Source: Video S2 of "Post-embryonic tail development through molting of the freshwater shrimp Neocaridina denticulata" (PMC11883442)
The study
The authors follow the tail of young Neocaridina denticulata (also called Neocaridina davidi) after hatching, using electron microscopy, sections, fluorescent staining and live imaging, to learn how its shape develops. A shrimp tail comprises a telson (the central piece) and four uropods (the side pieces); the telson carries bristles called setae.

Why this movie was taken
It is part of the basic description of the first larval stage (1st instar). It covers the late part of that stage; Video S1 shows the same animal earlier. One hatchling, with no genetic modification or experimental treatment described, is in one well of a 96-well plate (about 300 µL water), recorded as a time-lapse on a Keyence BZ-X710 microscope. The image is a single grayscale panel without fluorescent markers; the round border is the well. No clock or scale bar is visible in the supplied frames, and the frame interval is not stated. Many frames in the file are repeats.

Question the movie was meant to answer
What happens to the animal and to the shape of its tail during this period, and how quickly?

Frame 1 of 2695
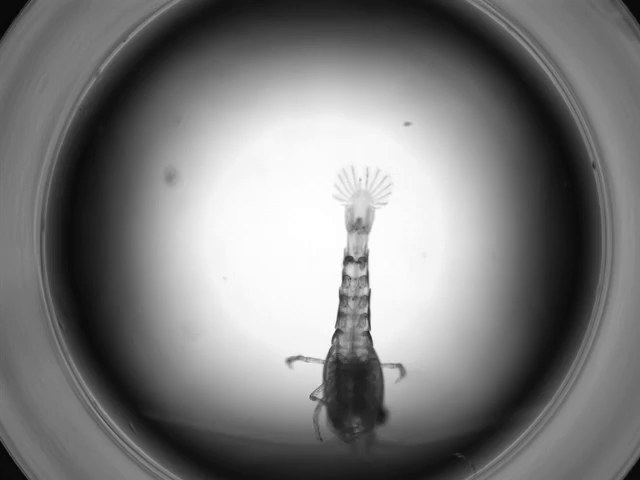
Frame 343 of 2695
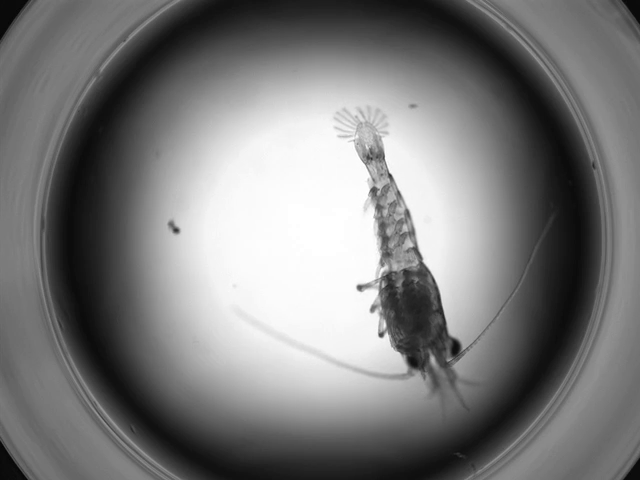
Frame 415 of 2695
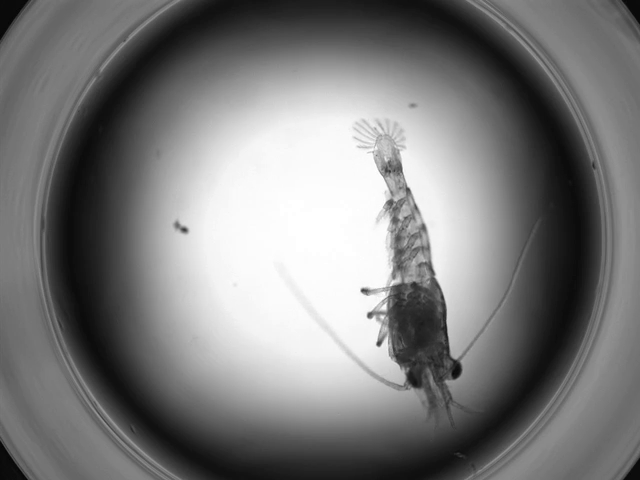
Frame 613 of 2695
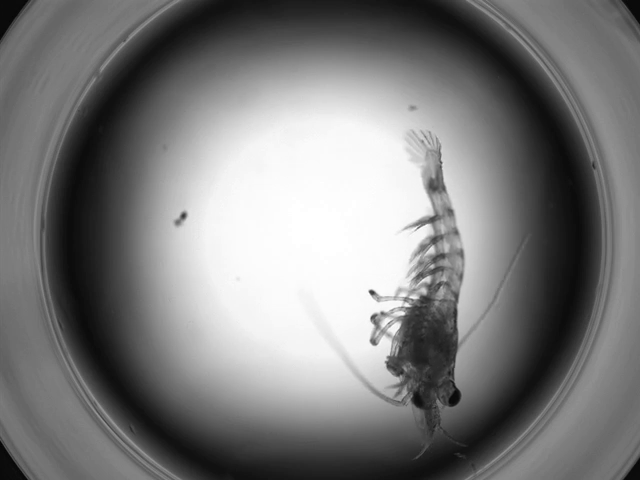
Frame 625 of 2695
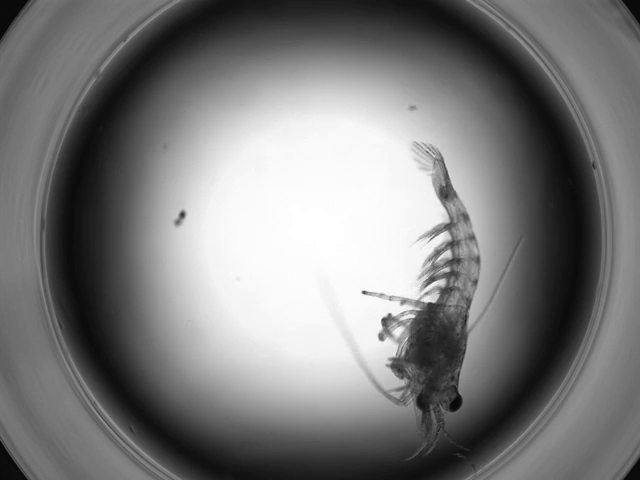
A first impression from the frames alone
Lines remain inside the shed telson, which tests the uropod-primordium reading. Seen in frames: paired lobes and slits flank the telson base early in the movie. After the moult the empty telson still contains fine internal lines, clearest at 2101 and 2310-2695. Established knowledge: the hindgut lining is cuticular and is shed at ecdysis. Inference: the residual lines may be hindgut lining, cuticle creases or cuticular partitions. If they match the earlier slits in position, part of the slit pattern belonged to old cuticle. If they do not, the early lobes were tissue that left with the animal, which strengthens the uropod interpretation. The notes never compare the two.

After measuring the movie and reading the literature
Shed shrimp tail keeps a fixed inner line
After one young shrimp moulted, its empty tail skin still held an inner line at the level where the hidden side-fins had been, so part of the earlier pattern may be old skin, but this movie cannot separate that from shed gut lining or a fold.

What cannot be decided comes first. Whether the line in the shed tail is the same structure as a slit seen before the moult needs a side-to-side match or a stained exuvia. Neither was possible: the living tail is seen face-on, the shed one curled and turned. There is one exuvia, from one animal.

Within that limit, the line is real. A strong interior line crosses the middle of the empty telson in 8 of 8 profiled views, and none is present nearer the joint, at 0.2 of the length, in 8 of 8. Its darkest point lies at 0.47-0.54 in 9 of 9 views, and its front end near 0.26-0.33. In some views an outline enters the measured strip, so the higher knot values are less secure. Far wall, setae and compression do not explain the line.

Before the moult, the lobes occupy about 0.4-0.75 of the same axis, the pale slits about 0.5-0.65, and a dark midline wedge ends near 0.55 (by eye). The levels overlap.

The proposed test was too sharp. It assumed that a match means old cuticle and a mismatch means tissue. The source paper shows both: uropod and telson tissue lie side by side, separated by a chitin-containing cuticular branch from hatching. After the moult the animal carries separate tail-fan blades, so lobe tissue left with it, whatever stayed in the skin.

The line's identity is inferred. A uropod-pocket wall is my first choice, at 45%: right level, constant place, and in frame 1751 a course towards the margin near the first seta. Several results count against it. Only one line is strong. A second, weak line at 0.4 in 6 of 8 views could equally be the other wall of a single tube. In 1751 the line lies near the projected midline. The paper's section at 40-50 hours shows no obvious septum. Hindgut lining, at 30%, is therefore a close rival: it is shed at ecdysis, and the anus lies near the line's distal end. A projected fold or far margin of the curled telson is also open. Retained cells fit poorly.

None of the three other movies opened shows an exuvia; Videos S5 and S6, which might, were not opened. The nearest paper is the source itself. What remains new is small: an inner line at the level of its cuticular branch stays in one shed telson. A flattened, chitin-stained exuvia would decide: two lateral pockets, or one midline tube joined to the anus.

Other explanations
1. Hindgut (rectal) lining, about 30%. For: hindgut cuticle is shed at ecdysis (established knowledge); the anus is ventral and midline at roughly 0.7 in the SEM (by eye), near where the line ends distally; two weak lines at 0.4 in 6 of 8 views with a ragged front end would fit a torn tube; the line is near the projected midline in 1751; a dark midline wedge ends near 0.55 before the moult. Against: no lining is seen trailing into the more anterior pleon; the knot keeps one axial position while the exuvia is moved.
2. Projected relief: far lateral margin of a curled telson, or ventral lobe creases, about 20%. For: the shed plate is trough-like and oblique, the far setal row merges with the line in 2231-2691, no separate line at 0.7 in 3 of 8 views, and the SEM shows ventral lobes with cross-creases near 0.53 (by eye). Against: the line is also present in the widest view, 1751, where both margins are visible.
3. Retained cells or debris, about 5%. For: the paper shows cells left after ecdysis. Against: those lie near the setal bases; a line of constant place from 1751 to 2691 is unlikely for debris.
4. Setal overlap, compression or a generic far wall: under 2% (no interior line at 0.2 in 8 of 8 views).

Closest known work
Nearest: PMC11883442 (source; opened). Same: the same animal type and the cuticular branch between uropod and telson before the moult. Left as new: only that an inner line at that level stays in one shed telson; that it is the branch is unproven.
PMC10111702 (millipede Niponia; opened, passages read): new legs form under old cuticle inside a transparent protrusion whose outer membrane is shed; here the candidate is an inner partition.
PMC13750586 (stenopodidean prezoeae; opened, passages read): embryonic cuticle is drawn off around the telson; no uropod pocket in the passages read.
PMC4525038 (Porcellio hindgut cuticle; not opened, abstract opening only): a crustacean hindgut has a cuticular lining.
Six searches of openly licensed titles and abstracts found no description of uropod-pocket walls in a shrimp exuvia.

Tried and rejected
Matching the two pale slits to a symmetrical pair: not established; two interior lines occur at 0.4 in 6 of 8 views but one is weak, and only one strong line is present at 0.5. Lateral alignment by setal bases: not run, because the shed plate is curled and turned. The first reader's either/or test (old cuticle or tissue): rejected, since a cuticle-lined pocket gives both. Averaging frames was used for 2391-2461 and 2601-2691; within-window change was larger in the earlier exuvia windows. Not done: a search of Videos S5/S6 for a second shed telson.

